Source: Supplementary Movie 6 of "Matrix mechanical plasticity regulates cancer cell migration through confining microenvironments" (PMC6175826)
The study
The authors embed human breast cancer cells (MDA-MB-231) in 3D hydrogels made of interpenetrating networks of alginate and reconstituted basement membrane. The gels have similar stiffness and pores under about 40 nm, but differ in mechanical plasticity, meaning how much deformation remains after a force is removed. They test how plasticity and protease activity relate to cell behaviour.

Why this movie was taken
It is the protease inhibitor condition in the high plasticity gel, with 10 µM GM6001 (broad-spectrum inhibitor) and medium containing serum and 50 ng/mL EGF. Companion movies show vehicle alone and a low plasticity gel. Cells express RFP-LifeAct (red, F-actin). Single panel: 3D rendering of a confocal stack spanning 40 µm, inside a gridded box. White marks come from centroid tracking: lines are tracks, squares appear to mark current centroids. Tracks are already drawn in the first frame, so they are not growing trails. Frames every 10 min for over 14 h; the printed clock appears to run from 0 to 15 h 10 min. Scale bar 50 µm.

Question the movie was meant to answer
Do cells in this gel change position when proteases are inhibited, and if so how many and how far?

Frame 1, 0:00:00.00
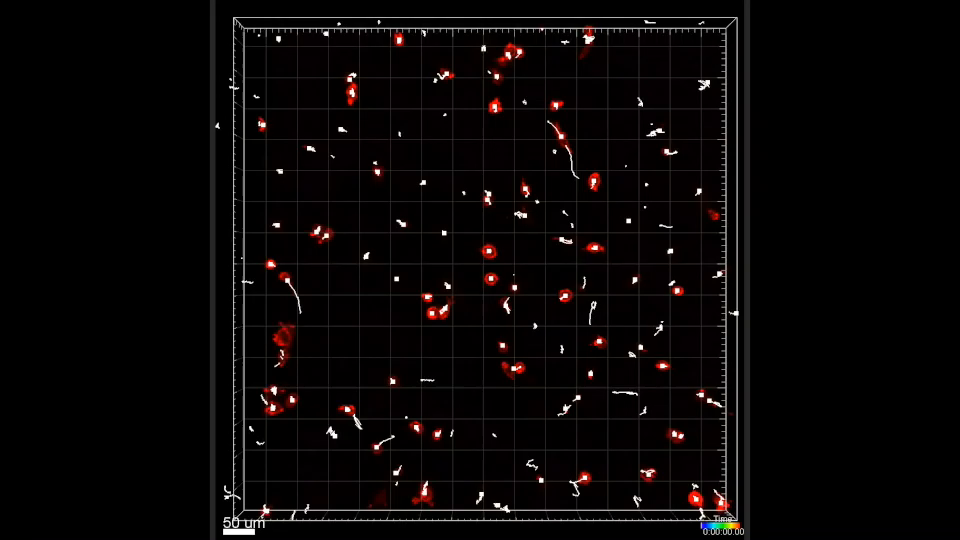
These breast cancer cells sit singly or in small clusters in a gel whose pores, under about 40 nm, are far too small for a cell or nucleus to pass through. In other 3D matrices, invasive cells often use metalloproteinases to cut a path. GM6001 blocks most of those enzymes, so a cell that moves here would probably have to open space mechanically, using actin-driven protrusion and actomyosin force. In a high plasticity gel, part of that deformation should persist, leaving room for the cell body. Serum and EGF supply the motility stimulus.

At the start, many cells are compact and rounded, with LifeAct marking F-actin in a cortical ring, the shape expected of a cell confined by its matrix. A minority are already polarized: one spindle-shaped body spans the gap between two tracks, and a few others are elongated or irregular in outline. Protease inhibition has therefore not forced every cell into a sphere.

No movement can be seen in a single frame, but the pre-drawn tracks preview the result. Most are short squiggles or dots, suggesting cells that jiggle in place, while a few run tens of micrometres, up to about 55 µm. The two beside the spindle lie nearly end to end, so together they form the longest path, about 100 µm. Whether whole cell bodies follow those paths, rather than centroids shifting through shape change or gel drift, is for later frames to show.

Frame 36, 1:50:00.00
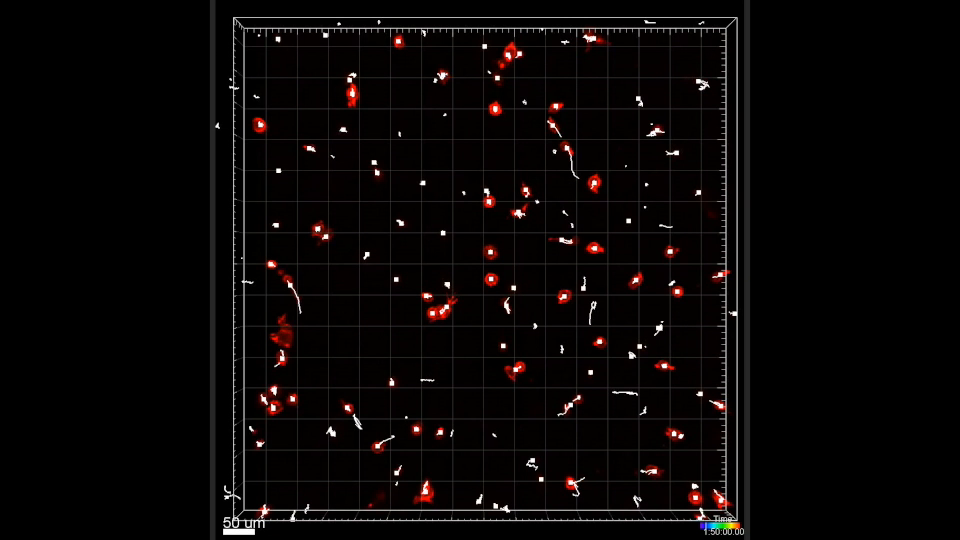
A few cells now carry their whole bodies through the gel with proteases inhibited, while most reshape or jiggle in place. A round cell near the bottom edge moves about 22 µm, roughly its own diameter, and its F-actin ring travels with its centroid, so this is translocation rather than shape change. It creeps during the first hour and covers most of the distance in the last 40 minutes, perhaps once the gel ahead yields. Round cells near the centre barely shift, which argues against bulk gel drift.

The spindle on the longest path parts by about 0:20 into two F-actin-rich bodies, each with its own centroid. A gap without visible F-actin opens between them, and their separation grows from about 30 to 42 µm. They could be two cells that began in contact or daughters finishing a division; one stretched cell is now less likely.

Other cells extend or redirect protrusions with little displacement, as expected if protrusion alone does not open enough room for the body.

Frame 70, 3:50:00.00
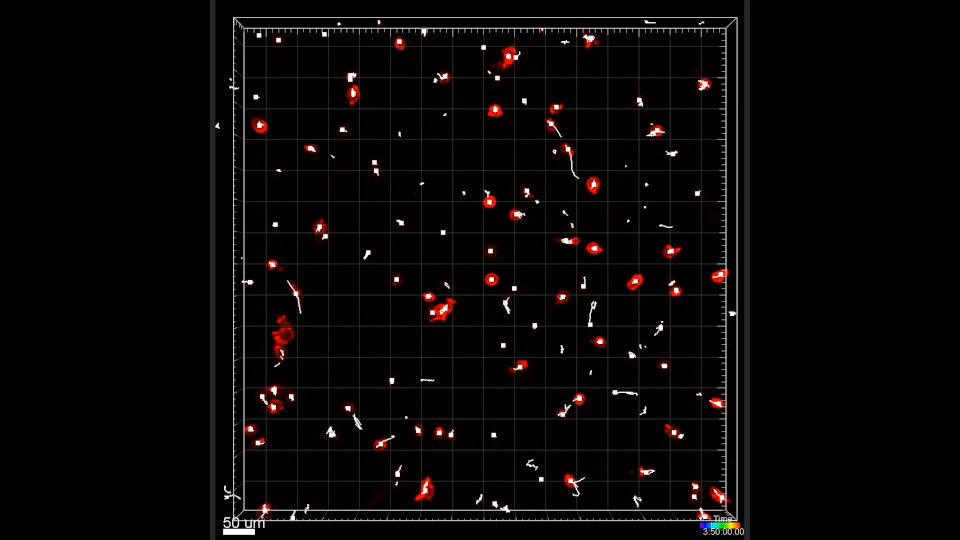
Migration without proteases looks intermittent, and a cell at far left now makes the clearest step. A thin F-actin process lies along its path ahead while the rounded body hangs back. From about 3:30 the body is drawn into that process, and the centroid has advanced about 16 µm by 3:50, half of it in those last 20 minutes. The process probably prepares a passage that the body then squeezes into; in other work, cancer cell protrusions permanently deform nanoporous matrix so that cells fit through [PMC9523704].

Elsewhere cells stall. The round cell near the bottom edge that travelled earlier shifts only a few micrometres, and the two bodies on the longest path almost hold position. The gel ahead may not have yielded, or polarity or traction may have lapsed; F-actin alone cannot tell these apart.

In a pair right of centre, the lower body's centroid springs back by 2:00 from a brief reach toward its partner, then drifts about 9 µm away while the partner rounds up. Most of that apparent early step is therefore shape change.

Near the bottom right corner, a large round cell dims and shrinks in place while a separate body brightens beside it. No furrow or splitting is seen, so cells at different depths explain this better than division.

Some long tracks carry centroids with no visible F-actin, so their movement cannot be verified here.

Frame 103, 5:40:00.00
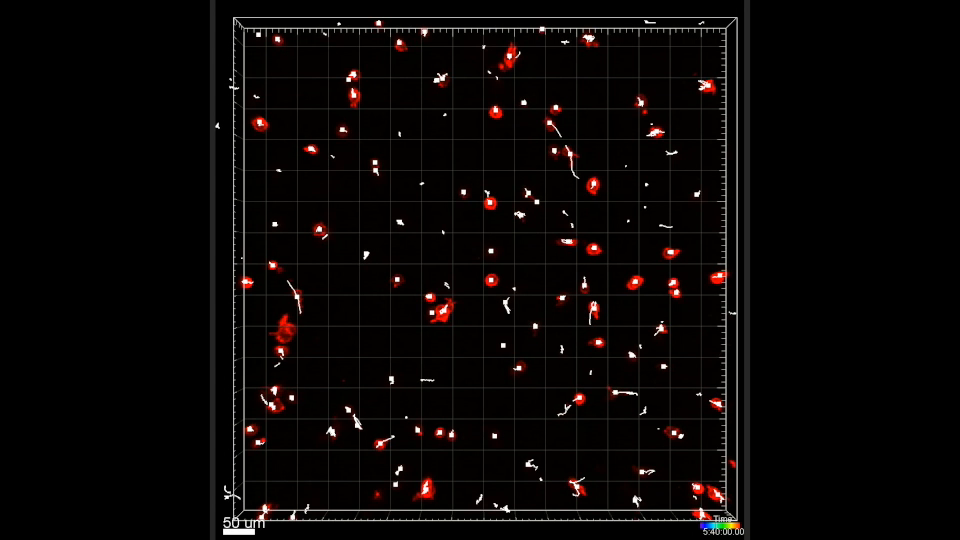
Single cells still make bursts of migration with proteases inhibited. Right of centre, a cell first tracked at 3:50 runs about 27 µm in one direction, mostly between 4:20 and 5:00, then nearly stops, with a short F-actin tail trailing behind it by 5:40. Its F-actin brightens during the run, so it probably also rose into the imaged volume. The far-left cell completes its step by about 4:10 and then pauses.

Near the bottom edge, the cell that travelled in the first two hours turns: from about 4:40 it sends a process off in a new direction. Its centroid shifts about 13 µm, but the rounded rear barely moves, so this is polarization more than body movement. The two bodies on the longest path separate to about 60 µm, which favours two cells over one stretched cell.

Most cells hold position, including the large irregular one at left, which reshapes its protrusions. Several cells fade while others brighten in place; vertical movement, a focus shift or reporter changes could explain this, so neither loss nor new arrival can be inferred.

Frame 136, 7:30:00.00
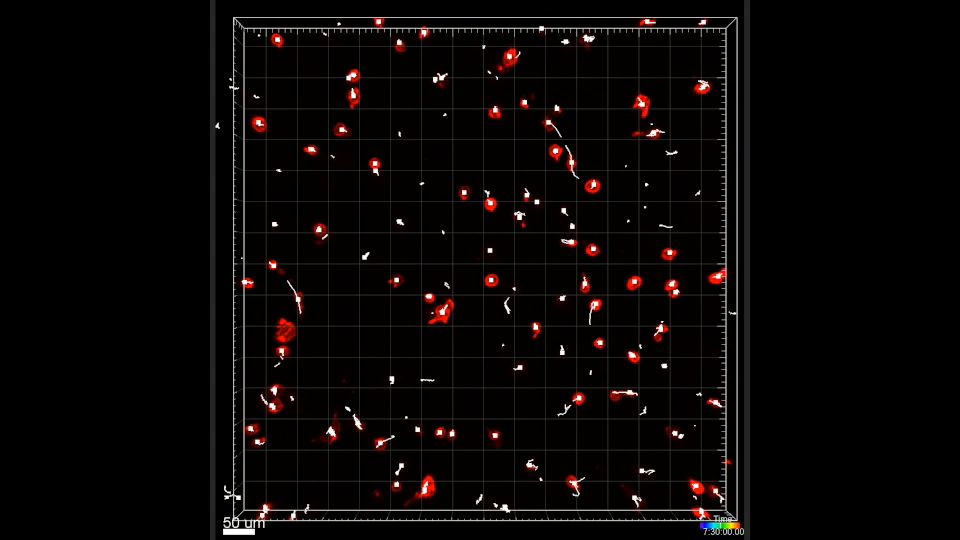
A cell advances along one axis despite protease inhibition: the lower of the two bodies on the longest path holds still until about 6:10, then creeps roughly 13 µm by 7:30. Its F-actin moves with its centroid. A sideways protrusion disappears as the body lines up with the path, so it may have abandoned one direction and committed to another. Its partner stays put, and their separation reaches about 75 µm, further supporting two independent cells.

Right of centre near the lower gel, a centroid jumps about 19 µm along a horizontal track between 5:50 and 6:00, while a rounded F-actin-rich body stays at the starting end and a thin F-actin process comes to lie along the track. Elongation, or a second cell, explains this better than whole-body migration.

Elsewhere, shape changes outpace travel. The cell near the bottom edge withdraws the process it had sent out, becoming compact again by about 6:40 close to where it began. A spindle visible at 6:30 is round by 7:30 nearly in place, the large cell at left loses its protrusions, and a cell near the bottom extends a long tail. Protrusive activity therefore persists, but rarely becomes net displacement.

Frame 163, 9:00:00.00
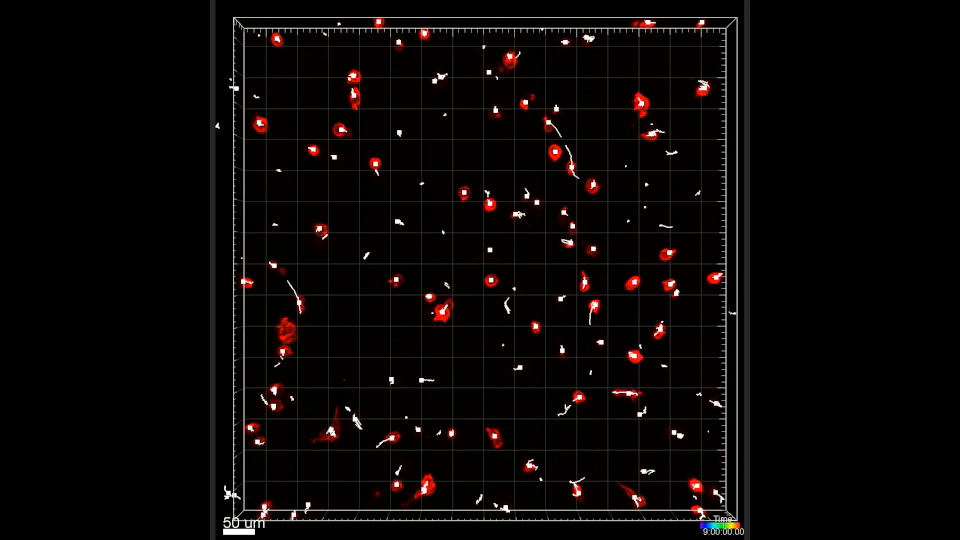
Cells use at least two gaits to move with proteases inhibited: slow creep and sudden steps. Left of centre near the bottom, a cell advances by about 20 µm, mostly after 7:50, its F-actin-rich body elongated along its track. The cell near the bottom edge that migrated in the first two hours instead holds still until about 8:30, then carries its F-actin roughly 15 µm by 9:00, in the general direction its withdrawn process had probed. This repeat step shows that a stalled cell keeps its ability to move. A delay followed by a jump would fit gel that yields abruptly or traction that builds up first, but neither is visible.

The rounded body at the start of the horizontal track gives way around 8:20 to F-actin drawn out along the whole track, about 45 µm. This favours one stretching cell over two, still with little net advance.

On the longest path, the lower body slows to roughly 7 µm while its partner stays put.

Other cells polarize without travelling: one at lower left extends long processes while its centroid holds. Protrusion is therefore not sufficient for migration.

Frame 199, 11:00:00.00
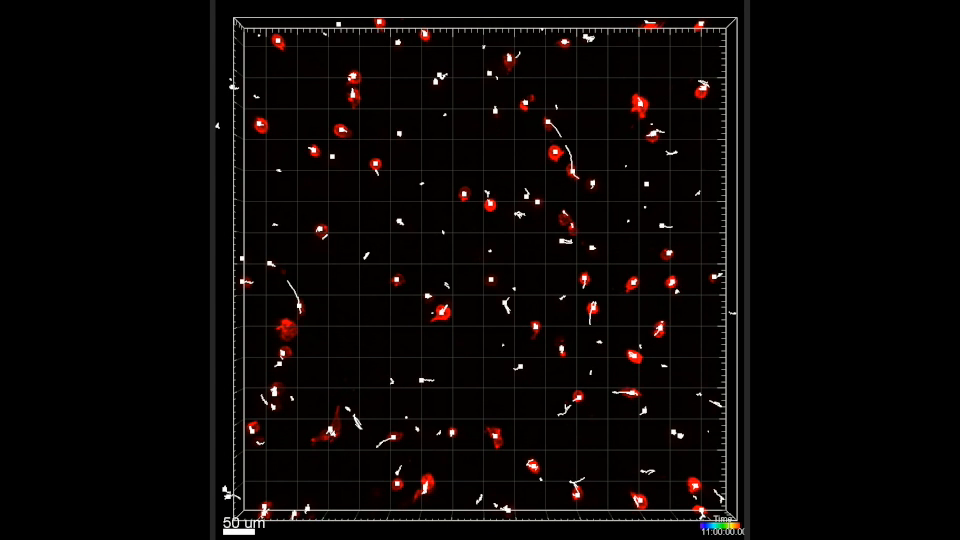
Most cells that travelled earlier now stall with proteases inhibited, and the clearest activity is rear retraction. The cell stretched along the horizontal track withdraws its trailing F-actin from the starting end, leaving a shorter body near the far end. Its centroid moves only about 5 µm, but together with the earlier extension this looks like a completed step: extend, then release and pull in the rear.

A cell near the lower right corner also loses its long tail, mostly by 10:00, and becomes compact toward its front, with about 8 µm of displacement. Actomyosin contraction probably drives both retractions, though myosin and adhesions are unlabelled.

On the longest path, the lower body creeps another 7 µm while its partner stays. The two recent movers near the bottom nearly stop. A central cell replaces one lobe with an opposite process without travelling, so protrusions can change direction while the body remains confined.

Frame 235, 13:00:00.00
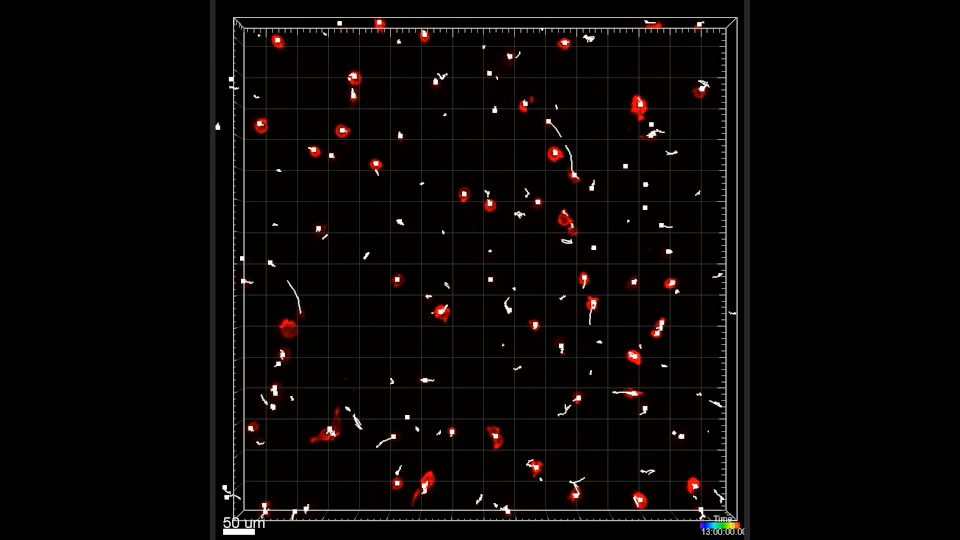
Most cells now hold position with proteases inhibited, and the remaining migration is slow creep. The far-left cell creeps about 10 µm farther by 12:40 as its F-actin dims, after which its centroid is lost; it has probably left the imaged depth. The lower body on the longest path advances about 7 µm with its F-actin while its partner stays put, so its persistence lies in direction rather than speed. Right of centre, a cell moves about 8 µm along its track as its rounded outline becomes jagged, consistent with protrusions gripping or pushing on the gel. The cell on the horizontal track gains only about 3 µm, so its earlier rear retraction has not led promptly to another step.

Shape still changes without travel. The lobed cell at left rounds up, and a cell near the bottom keeps a long process while its centroid barely moves. Near the right side, an elongated body acquires a second centroid at 12:20, and the two lie about 18 µm apart by 13:00. Two F-actin-rich masses were already distinguishable there hours before, so this is probably the tracking separating two touching cells rather than a new division.

Several cells fade in place, which limits any count of stationary cells.

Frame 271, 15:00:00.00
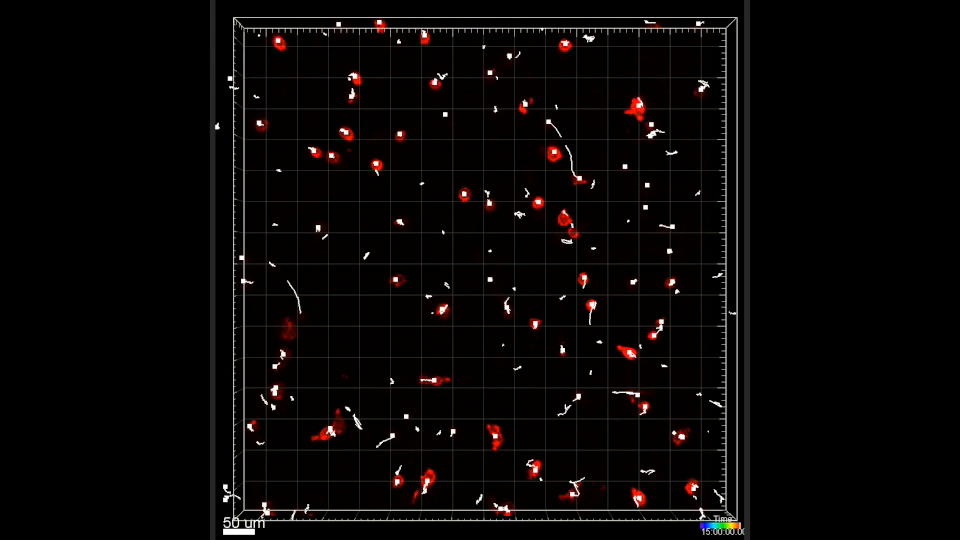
Near the end, a few cells still polarize and advance with proteases inhibited, while most stay confined. Left of centre in the lower gel, a spindle's F-actin strengthens as its centroid advances about 14 µm. A thin process appears well ahead of the body by about 13:50, and by 15:00 the bulk of the F-actin has moved into it, so a process again leads and the body follows, although part of the brightening may be vertical movement into the imaged volume.

The lower body on the longest path turns sideways, creeping about 9 µm at a fairly even pace, with F-actin extended in the new direction from about 13:30. It held its course for hours but can still re-steer, probably where protrusion finds a grip or yielding gel.

A rounded cell at right throws out a pointed process only after 14:40, with about 10 µm of centroid shift, so true translocation is uncertain. The paired centroids above it separate from about 18 to 24 µm, as expected of two cells. The jagged cell nearby becomes compact without advancing.

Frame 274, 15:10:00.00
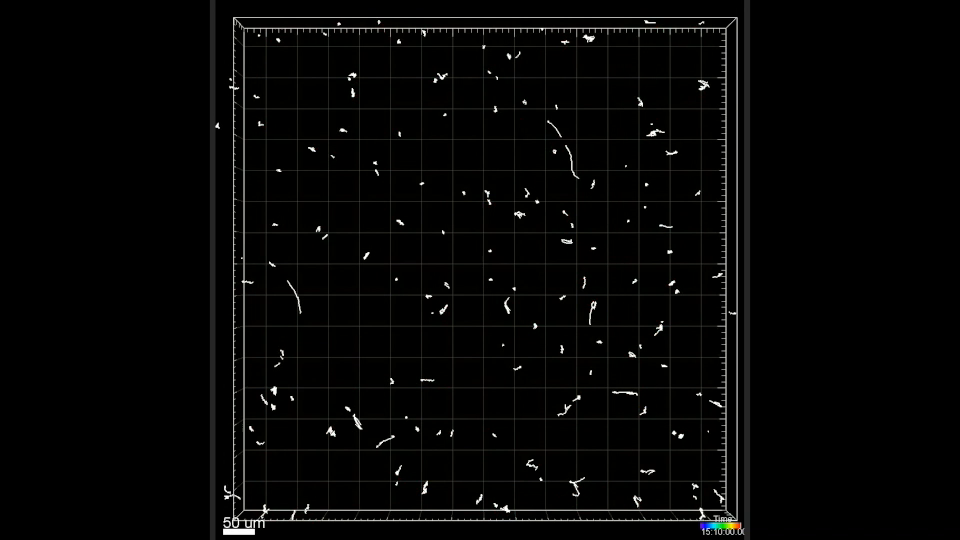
No cell behaviour can be read from this last frame: F-actin and every centroid marker vanish together while the tracks stay, which fits the rendering running past the last image volume rather than cell death or actin loss.

The bare tracks summarize the outcome. With proteases inhibited, most of the roughly 100 or more tracks are dots or short squiggles, as expected of confined cells. Only about seven span 30 µm or more, and some long ones never carried clear F-actin. The two longest, each about 55 µm in projection, belong to the far-left cell and to the lower body on the longest path, both of which did carry F-actin.

That path is two separate tracks of roughly 33 and 55 µm. Their near ends lie about 17 µm apart and the last centroids sat at the far ends, so two neighbouring cells, possibly daughters, moved apart, the upper one mostly early on.

Such travel supports protease-independent migration by a minority, probably through mechanical opening of the gel, though gel deformation was never imaged and GM6001 does not block every protease.

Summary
These breast cancer cells sit in a gel whose pores are too small for a cell body. With metalloproteinases inhibited, a moving cell probably has to push the gel open mechanically, and plasticity should leave some of that space open. Most cells stayed confined, reshaping around nearly fixed centroids, while a minority migrated.

A cell at far left sent a thin process ahead, drew its body into it around 3:30–4:10, and covered about 25 µm by 3:50, 38 µm by 9:00 and over 50 µm by 12:40. One spindle parted into two bodies by 0:20, which moved apart to about 50 µm at 3:50 and about 95 µm at 13:00. One cell near the bottom edge stepped twice: about 22 µm by 1:50, then, after a long stall in which it extended and withdrew a process, about 15 µm between 8:30 and 9:00. Another ran about 27 µm, mostly from 4:20 to 5:00. Near the lower right, a cell stretched along its track around 8:20 and retracted its rear by 11:00, one apparent extend-and-release step. Most movers then stalled, though a few advanced again by 15:00. Gel deformation and myosin were not visible.

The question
Yes, some cells change position with proteases inhibited; this is answered clearly, because F-actin-rich bodies move with their centroids (compare 0:00, 3:50, 9:00 and 13:00). How many and how far is only partly answered. The bare tracks at 15:10 show about seven of roughly 100 or more spanning at least 30 µm, the longest about 55 µm in projection; most span under about 15 µm. Cells fade, tracks may break or divide, and a short track may reflect brief detection, so tracks are not a cell count.

The companion movies put this in context. Counting only tracks followed for about two hours or more, 33 of 154 span at least 15 µm here, 17 of 115 in the same kind of gel with vehicle, and none of 139 in the low plasticity gel with inhibitor. Travel therefore goes with plasticity, and the inhibitor does not visibly suppress it. This is one field per condition, and GM6001 spares some proteases.

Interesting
1. One spindle at 0:00 gives way within 20 minutes to two bodies that travel in opposite directions. They could be daughters sharing a passage opened along the division axis, or neighbours that repel each other. I am fairly sure there are two cells, but unsure of their origin. A nuclear label imaged from before separation would tell.

2. Some cells creep, while others pause and then shift about 15–20 µm within about 40 minutes. The gel may yield at a threshold, or contractility may come in pulses. In other work, breast cancer cell protrusions raise their force in steps every 30 s to 6 min [PMC9523704], faster than these frames can show. I am moderately sure of the pattern and unsure of the cause. Embedded beads with a myosin reporter, imaged every minute, would show which comes first.

3. Protrusion is often uncoupled from travel: a cell at lower left holds long processes from 9:00 to 13:00 with little displacement, whereas the far-left cell's body follows its process after hours of delay. The nucleus may be the limiting obstacle, or the processes may lack grip. I am confident of the uncoupling, but both causes are guesses. Nuclear tracking, lamin A/C depletion and integrin blocking would help separate them.

